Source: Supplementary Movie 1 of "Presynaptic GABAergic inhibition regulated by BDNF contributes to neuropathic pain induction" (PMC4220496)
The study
The authors examine how GABA acts on the central terminals of primary sensory neurons in the mouse spinal cord, and compare uninjured mice with mice after sciatic nerve injury or BDNF treatment, in relation to pain.

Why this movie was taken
It is the uninjured control example. It shows the superficial dorsal horn in a 300 µm transverse lumbosacral slice from an adult male Advillin-GCaMP3 mouse, in which the calcium sensor GCaMP3 (brighter when calcium rises) is expressed only in sensory neurons, so the signal comes from their afferent terminals. Two-photon imaging, single panel; the blue-to-green/yellow colours appear to be a pseudocolour intensity scale (not stated). The slice is perfused in sequence with high KCl (40 mM, depolarizing, with glutamate receptor blockers CPP and CNQX), GABA (1 mM), and KCl plus GABA. Switch times are not marked. Scanning was at 1 Hz; there is no printed clock, and many file frames are duplicates, so the movie's time step is unsure. Scale bar 10 µm.

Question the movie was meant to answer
How does the calcium signal in afferent terminals of an uninjured mouse behave under each of the three solutions, and does GABA alter the response to KCl?

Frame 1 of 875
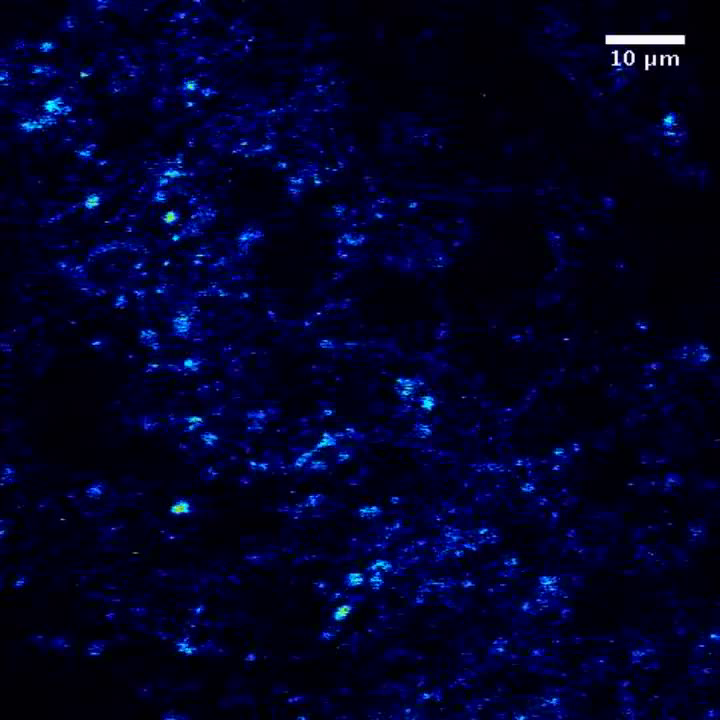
The central terminals of sensory neurons, whose cell bodies lie outside the cord in the dorsal root ganglia, appear to be close to rest here, with low calcium. GCaMP3 is confined to these neurons, so the scattered spots about 1–3 µm across are probably boutons and varicosities, and a short oblique streak is probably a stretch of axon. The dark gaps between them, some 10 µm or more wide, probably hold unlabelled dorsal horn neurons, glia and dendrites. Most terminals are dim and only a few are brighter, which could mean higher resting calcium, more sensor or a larger bouton; one frame cannot separate these.

Normally an arriving spike opens voltage-gated calcium channels, and the calcium that enters triggers glutamate release. High KCl replaces the spike by depolarizing the terminals directly, while CPP and CNQX block NMDA and AMPA/kainate receptors, limiting feedback through glutamatergic circuits.

GABA tests presynaptic inhibition. Sensory neurons keep chloride high through NKCC1, so GABA-A receptors usually depolarize their terminals, yet still inhibit by shunting current and inactivating sodium and calcium channels; GABA-B receptors also suppress calcium channels. GABA alone could therefore raise calcium slightly or not at all, and with KCl it should reduce calcium entry if inhibition is intact.

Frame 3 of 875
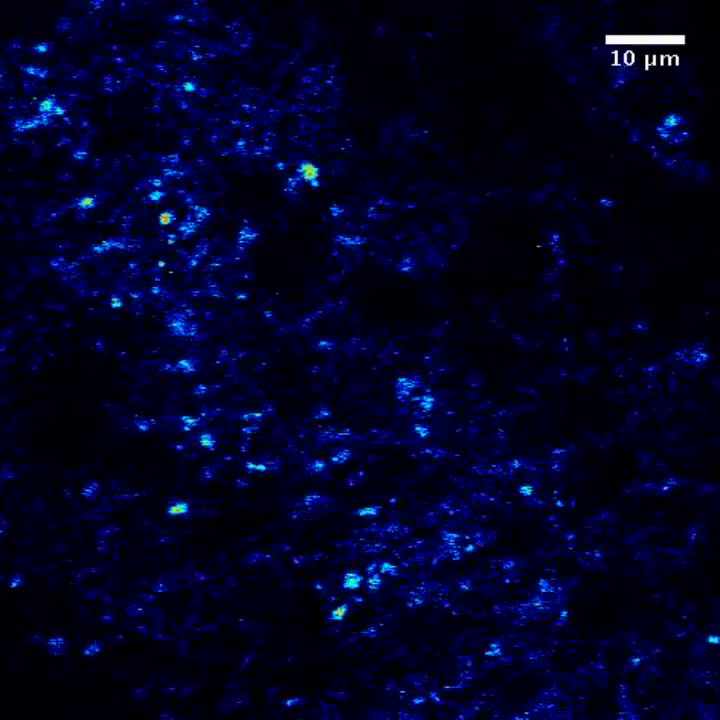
Most terminals stay near their resting calcium, but one bouton cluster about 2–3 µm across, in the upper part of the terminal field beside a dark gap, goes from dim to among the brightest while its neighbours change little. If this is a real calcium rise, it is local. High KCl should depolarize all the terminals it reaches, so a change in one bouton suggests that the KCl has not yet acted here. A spontaneous spike in that one afferent, or calcium released from its internal stores, could do this, and neither can be told apart here.

A small movement of the slice could also have brought this bouton into the thin two-photon plane. The neighbouring terminals have shifted by about half a micrometre, and the short oblique streak, probably axon, has largely faded, which fits a change of plane as well as a fall in calcium. A quick decay in the same place would favour a transient.

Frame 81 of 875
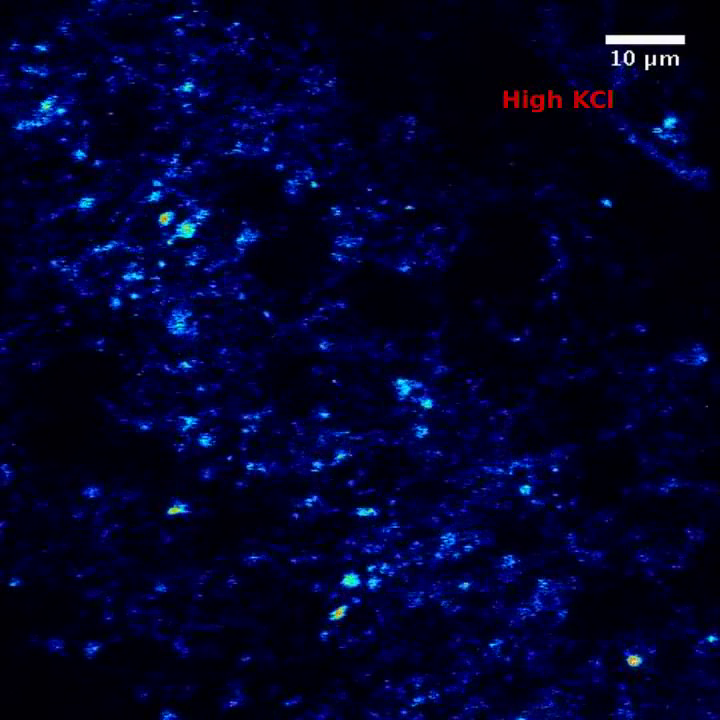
The bouton that lit up earlier was probably having a real calcium transient. It faded step by step to near its resting level while its neighbours held steady and stayed in place, before any KCl label appeared. This fits a brief local calcium entry or store release, then clearance by pumps and exchangers, better than a shift of the slice.

The label now marks high KCl, and the terminals are only starting to respond. One bouton low in the field, previously near background, brightens within a few frames of the label's start and stays among the brightest. Later a cluster next to a steadily bright bouton jumps in one step, then loses about half of that rise. The dense fields have gained only about a tenth above rest, so the full depolarization has probably not arrived. Potassium may still be building up in the tissue, with the most excitable or best-exposed afferents opening their voltage-gated calcium channels first. Spontaneous events like the earlier one could also explain these few, scattered rises.

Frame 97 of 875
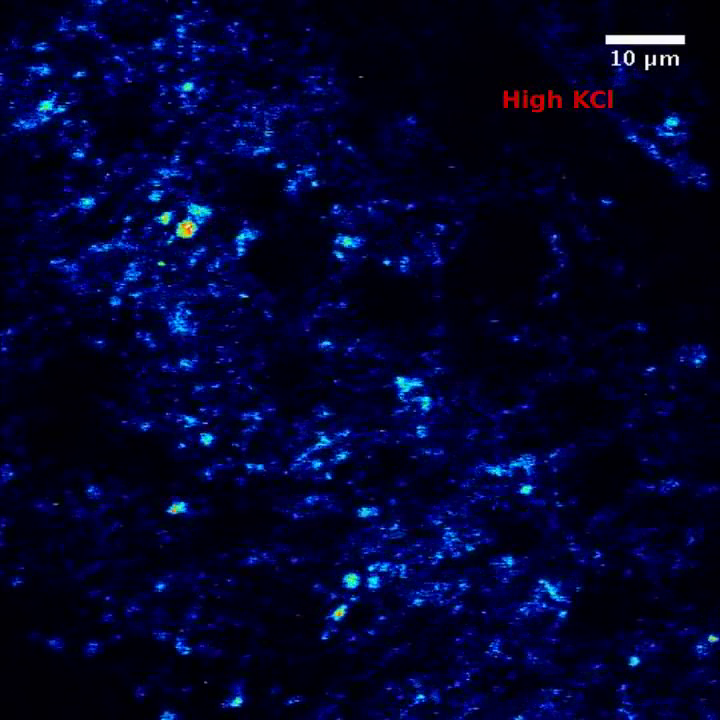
The strong responders are being recruited piecemeal rather than all at once, as expected if potassium is still building up and each afferent crosses its calcium-channel threshold at a different time. The cluster beside the steadily bright bouton climbs over successive frames to become the brightest in the field, and the bouton touching it rises too. Groups in the middle and lower field also brighten and stay up, and a cluster by the central dark gap joins last. Behind them the dense fields of dim terminals creep up together, from about a tenth to between a quarter and a third above rest, so the depolarization is already reaching the wider population.

Calcium is also falling in places. The low bouton that had seemed to hold its rise fades steadily, so that rise was a transient and weak evidence for sustained KCl depolarization. Another cluster nearby peaks midway and then partly dims. Either their calcium channels are inactivating while pumps and exchangers clear calcium, or these were spontaneous events. Slight tissue movement cannot easily explain rises and falls in opposite directions among neighbours.

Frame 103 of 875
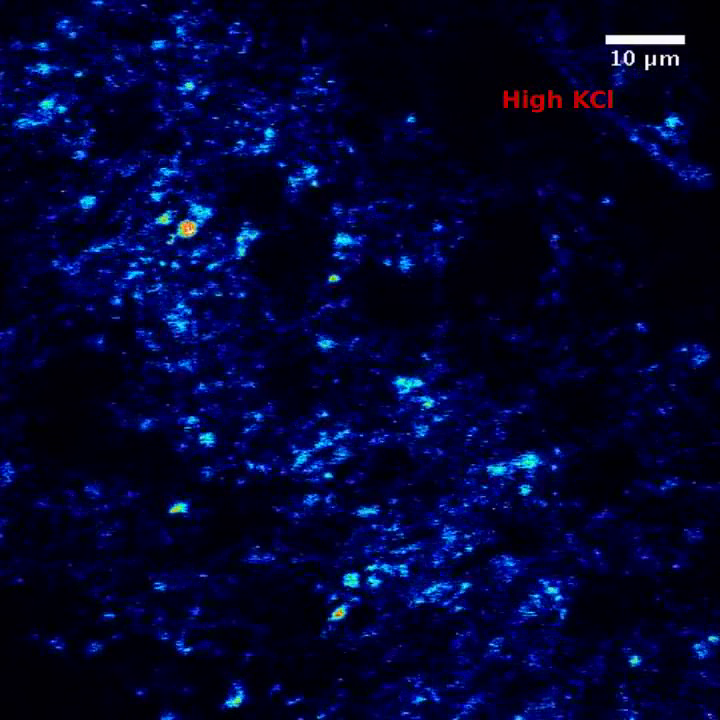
The depolarization is spreading further through the terminal population. Many previously dim boutons rise together, most clearly in the dense fields around the brightest cluster and in the lower middle, which reach roughly 35–50% above rest, and the oblique, probably axonal, streak is more continuous. Such a shared, graded rise across separate afferents fits potassium building up in the tissue and opening voltage-gated calcium channels in more terminals, better than scattered spontaneous events do. A slight change of focal plane is unlikely to lift so many separate terminals in the same direction.

One bouton about 1 µm across, between two dark gaps, behaves differently: it goes from near background to bright in a single step and stays up. It may have crossed a spike or calcium-channel threshold, though it has not been followed long enough to rule out a brief transient.

The brightest cluster holds its high calcium, so entry there roughly balances clearance, or the sensor or display is near its ceiling. A few already bright boutons slip slightly, so the response remains uneven.

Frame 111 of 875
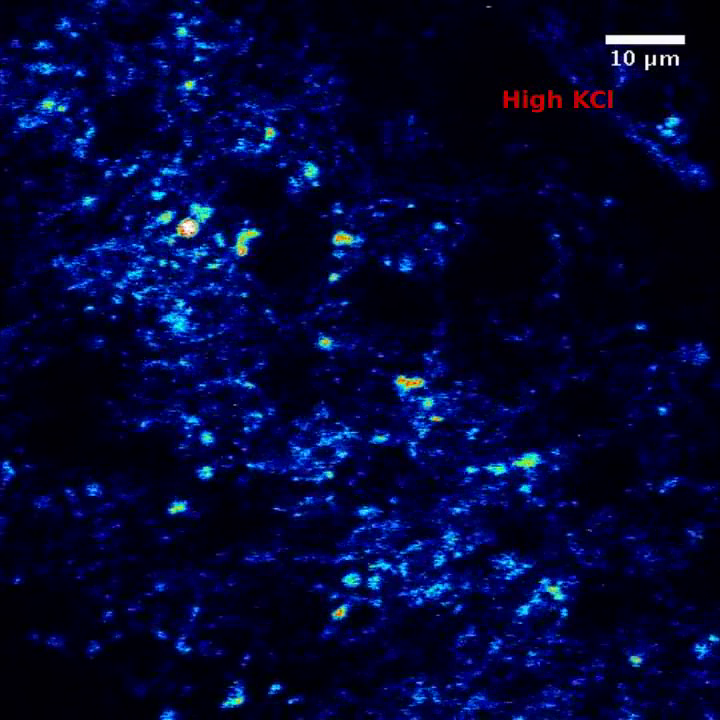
Individual afferent terminals are now being recruited strongly, some abruptly and others gradually. A curved bouton cluster about 3–4 µm long and another across the adjacent dark gap jump together between successive scans and stay high. They may be varicosities of one afferent that fired, or separate terminals crossing a calcium-channel threshold together. The cluster lower in the central field instead climbs over several scans, as expected if calcium keeps entering faster than pumps and exchangers remove it. Two more small boutons brighten last, one high in the field and one beside that climbing cluster.

The dense fields of dim terminals climb with them, to roughly 50–95% above rest, so KCl is now depolarizing the population and not only a few excitable afferents. The largest rises still belong to a subset, through differences in channels, excitability or potassium exposure. The small bouton that switched on earlier has not kept growing but remains elevated, which argues against a very brief transient. The brightest bouton rises further to the top of the display, so later increases there may be hidden.

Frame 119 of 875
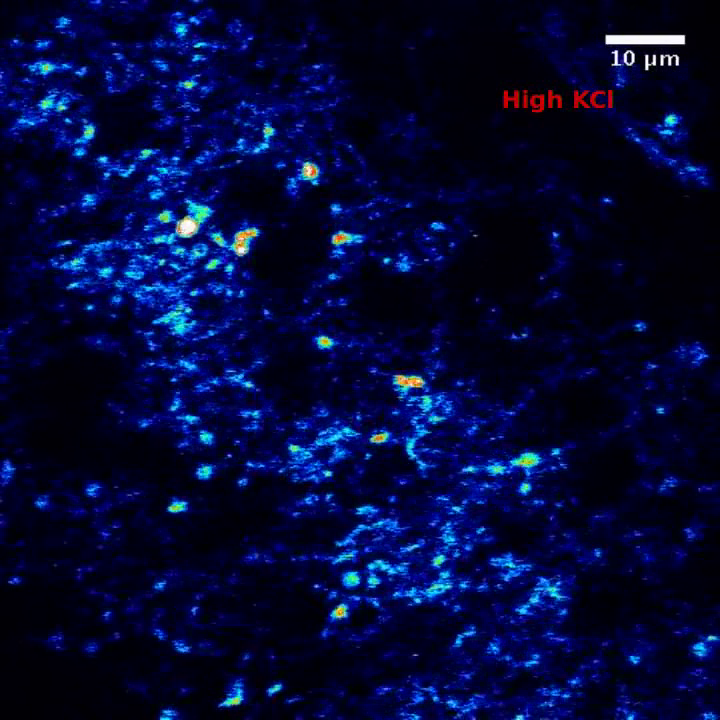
The afferent terminals are still being driven under high KCl, but each follows its own calcium course. A round bouton at the upper edge of the dark gap rises abruptly from moderate to near the top of the display and stays there. It sits where the first frames showed the lone transient, so this may be an especially excitable terminal. The curved cluster holds a plateau, then steps up late, while the cluster across the gap changes little. Their separation weakens, without excluding, the idea that the two belong to one afferent. A small bouton in the lower central field climbs more gradually.

A few terminals are already recovering. The late-lit bouton beside the lower central cluster fades, as does the small one between two dark gaps, probably the one I had read as sustained; its response now looks like a slower transient. With KCl still labelled, calcium channel inactivation plus clearance could explain this, as could a spike burst ending.

Meanwhile the dense fields keep rising, to between about 1.7 and 2.4 times their resting level. Calcium entry is therefore widespread, with the bright clusters as its extremes.

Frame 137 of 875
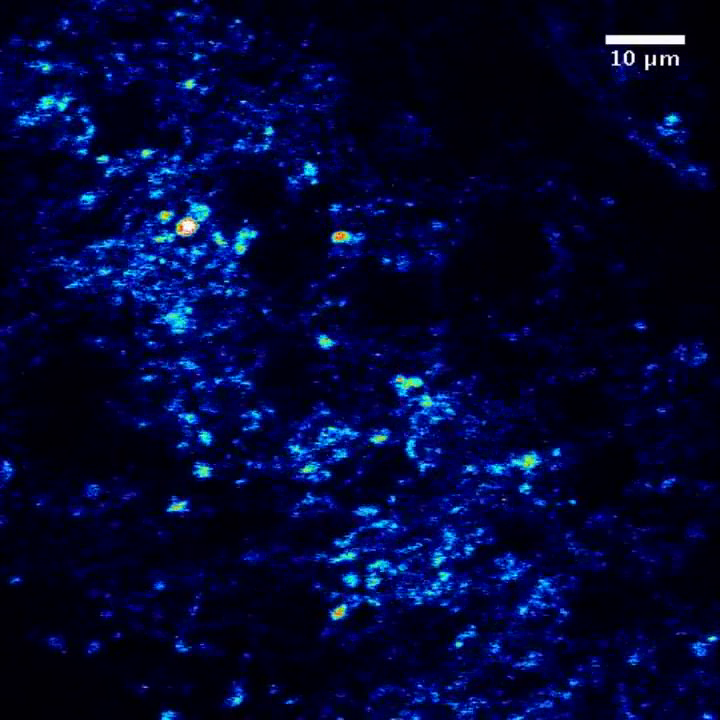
The KCl response peaks and then turns into recovery. The KCl label disappears almost at once in this interval, yet calcium in the dense fields climbs for a few more scans, to about 1.8–2.5 times rest, before falling. Potassium probably lingers and then washes out, letting terminals repolarize and calcium channels close while pumps, exchangers and perhaps mitochondria clear calcium. Channel inactivation, already suspected under KCl, may contribute.

Recovery is staggered. The round bouton at the upper edge of the dark gap falls gradually, then faster, to modest calcium, and the curved cluster follows a similar course. The lower central cluster holds its plateau much longer before dropping at the end. The bouton cluster across the gap stays high, further weakening the idea that it shares an afferent with the curved cluster. The brightest bouton stays near the display ceiling, with only a slight retreat at its rim.

The dense fields lose roughly a quarter to two-fifths of their rise by the end, so the whole population is now recovering. Terminals keep their positions while declining at different rates, so drift is an unlikely main cause.

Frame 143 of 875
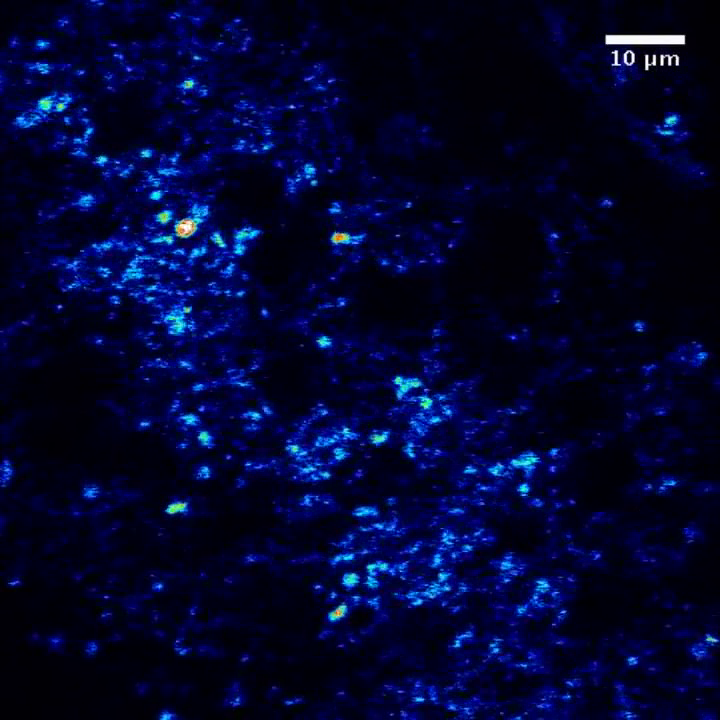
The afferent terminals keep clearing the calcium left by the KCl response, now as a population. The dense fields fall quickly and together, down to roughly 30–80% above rest, so they are losing calcium about as fast as at any point in the recovery. The lower central cluster loses its remaining peak over successive scans, and the small bouton at the lower left of that region fades almost to the level of its dim neighbours. The curved cluster slips a little further, and the oblique, probably axonal, streak loses continuity. This fits calcium channels closing as potassium washes out, with pumps and exchangers removing the rest, although a slight focal shift could explain part of the streak's fading.

A few terminals stay high: the brightest bouton, the cluster across the gap, whose brief flare does not last, and a bouton at the lower edge of the field. Because they stay bright while others recover, they may clear calcium slowly, remain depolarized, or simply have high baseline brightness from more sensor. No terminal shows a sustained new rise.

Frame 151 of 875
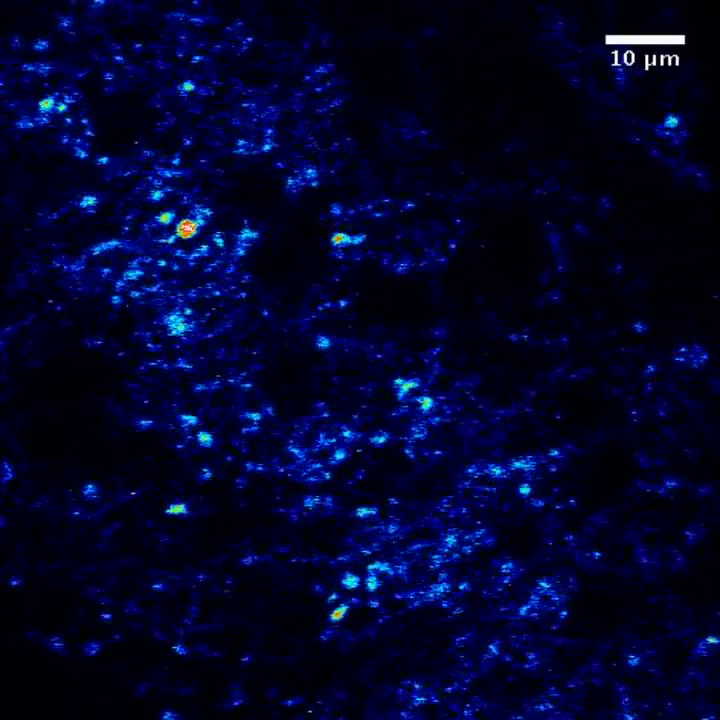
The terminal population keeps moving back toward resting calcium, and two of the holdouts from the KCl response now join in. The bouton cluster across the gap dims stepwise from near the top of the display to moderate, and the brightest bouton slips slightly. Their decline means that high sensor content alone cannot explain why they stayed bright; calcium was probably still elevated and clears late. The small bouton by the central dark gap holds for several scans, then drops, while the dense lower field thins further. Because boutons start to fall at different times, bleaching or drift is unlikely to be the main cause. The bouton at the lower edge barely changes, so high baseline brightness remains possible there.

One cluster at the edge of the lower dense field goes against this trend: it jumps from dim to bright in one step, then fades over the next scans while its neighbours stay quiet. This resembles the early transient, probably a spontaneous spike or local store release. GABA depolarizing the terminals would be expected to affect more than one.

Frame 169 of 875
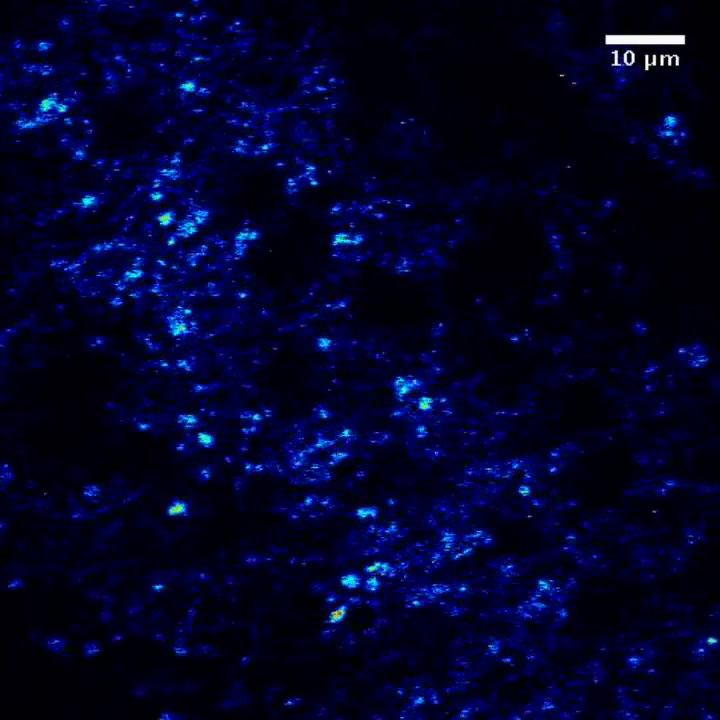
The terminal most strongly driven by KCl finally clears most of its calcium, so nearly all the clear responders are now well on the way to rest. The brightest bouton holds near its peak, drops sharply to moderate, pauses there for a few scans, then sinks most of the way into the dim field it rose from. The steadily bright bouton about 3–4 µm away hardly changes, so bleaching or a general focal shift cannot easily explain the fall. The long plateau before the drop may partly be a ceiling effect: calcium could have been falling earlier while GCaMP3 or the display was near saturation. Late channel closure or slow mitochondrial calcium release could also delay recovery.

The cluster across the gap loses about half its remaining signal around midway and then declines slowly, and the oblique, probably axonal, streak fades and breaks up gradually. The bouton at the lower edge stays brighter than it was before KCl, so slow clearance remains likely there on top of a high baseline. The dense fields still keep about a tenth to a quarter above rest. No group of terminals rises together.

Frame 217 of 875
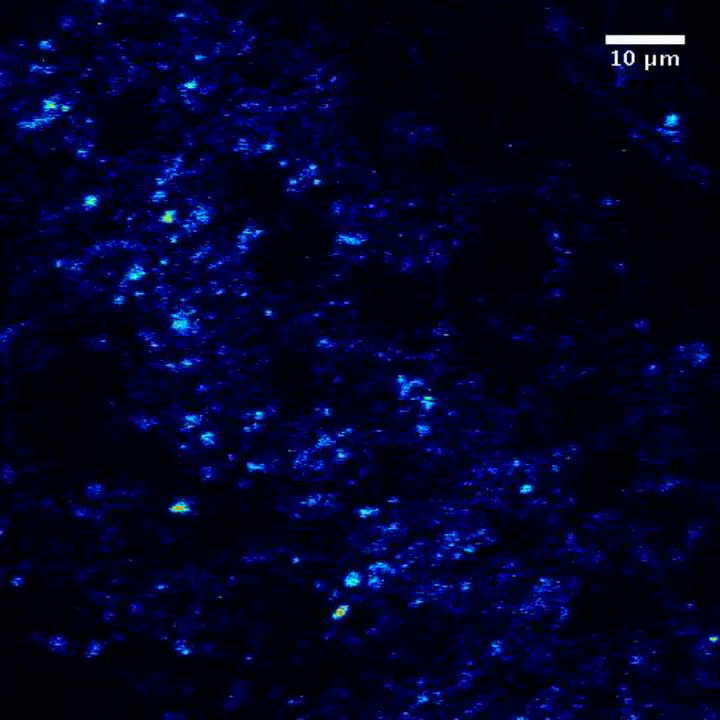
The afferent terminals are settling into a resting state after the KCl response. Their calcium channels are probably mostly closed, with pumps and exchangers catching up with the last of the calcium. The dense fields lose nearly all of their remaining rise, the bouton cluster across the gap loses a little more of its signal, and the small bouton by the central dark gap also fades, so the slowest clearance is nearly complete. The steadily bright upper bouton keeps its level apart from flicker, which supports high resting brightness, from more sensor or higher basal calcium. The bouton at the lower edge instead slips back toward the level it had before KCl, so part of its brightness was a slowly clearing KCl response.

Other boutons flicker without a lasting rise, and the whole field shifts by only about a quarter to a third of a micrometre, so slight changes of plane could account for much of this. No group of terminals brightens together and no GABA label is shown, so this stretch is best read as a recovering baseline, not as evidence that GABA has no effect.

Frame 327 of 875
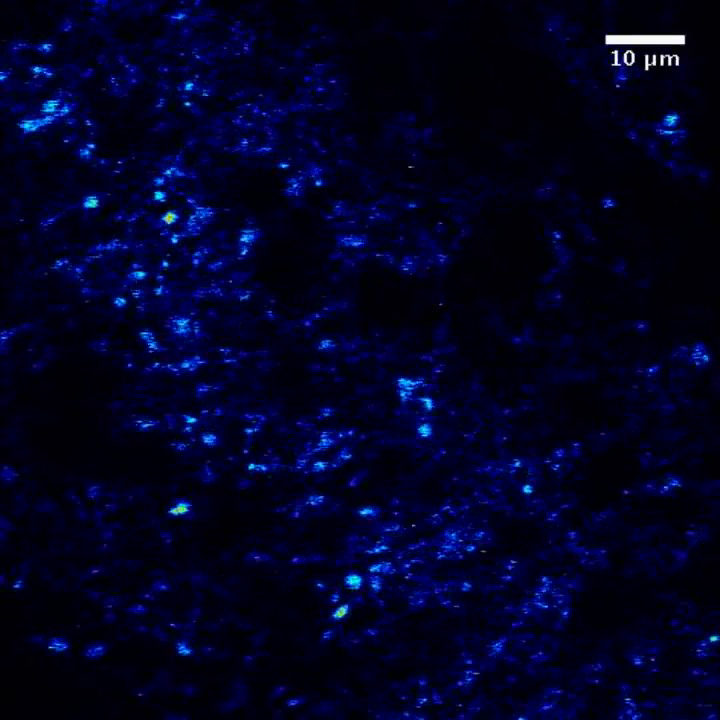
The afferent terminals remain at rest, with calcium entry and clearance in balance and no group of boutons rising together. The last small excess left by KCl disappears, and the population then holds a flat baseline. The steadily bright bouton in the upper field dips slightly by midway and recovers only in part. In the lower field one bright bouton keeps its level, which supports high resting signal, while the one at the lower edge eases down to about its level before KCl, completing its slow recovery.

In the upper dense field, one diffuse cluster and a small bouton lose a little signal while a faint cluster just below becomes clearer. Such small, opposite changes among neighbours fit slight changes of focal plane at least as well as local calcium shifts. The persistence of most boutons argues against major bleaching or loss of terminal health, so they probably remain usable for the next test.

No solution label is visible, so this is a stable baseline that a GABA response can be judged against; it does not yet show whether GABA alone alters calcium.

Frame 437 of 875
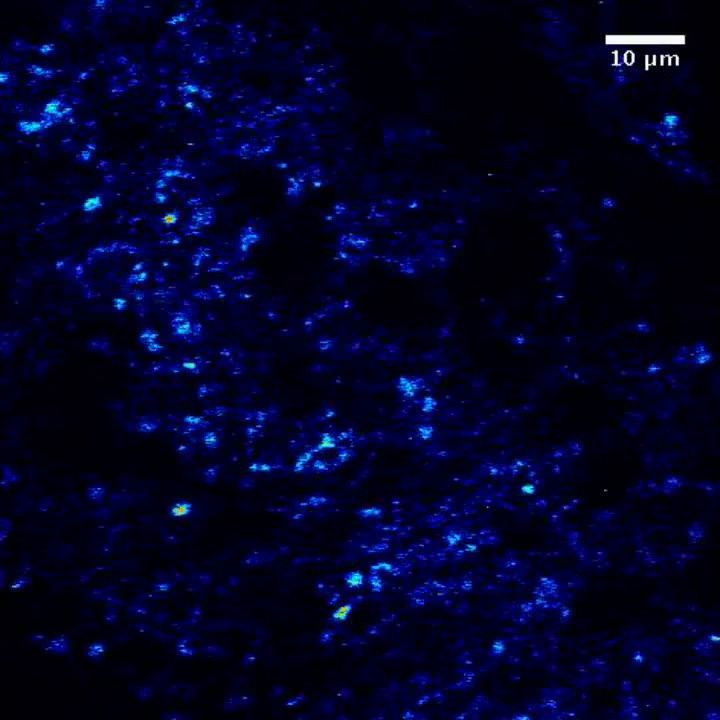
The afferent terminals show a small, shared calcium rise around the labelled GABA application, far weaker than the one KCl drove. Before the label the population is flat; while GABA is labelled the dense fields reach about 10% above that baseline, then begin to slip back once the label has gone. KCl had nearly doubled or more than doubled them. A small rise is what GABA-A depolarization opening a few calcium channels would give, because sensory neurons keep chloride high [PMC7795800]. The rise starts shortly before the label, however, so a slight change of focus or an imprecise label cannot be excluded.

Two local changes stand out. An oblique row of boutons in the central field brightens by about a third as the label starts and stays up to the end. A small bouton beside the central dark gap roughly triples and is dimming again by the end. These afferents may be depolarized more than others, or may have moved into view.

Shunting, channel inactivation and GABA-B receptors probably keep entry small elsewhere. GCaMP3 reports calcium, not voltage, and inhibition itself remains untested until KCl is added.

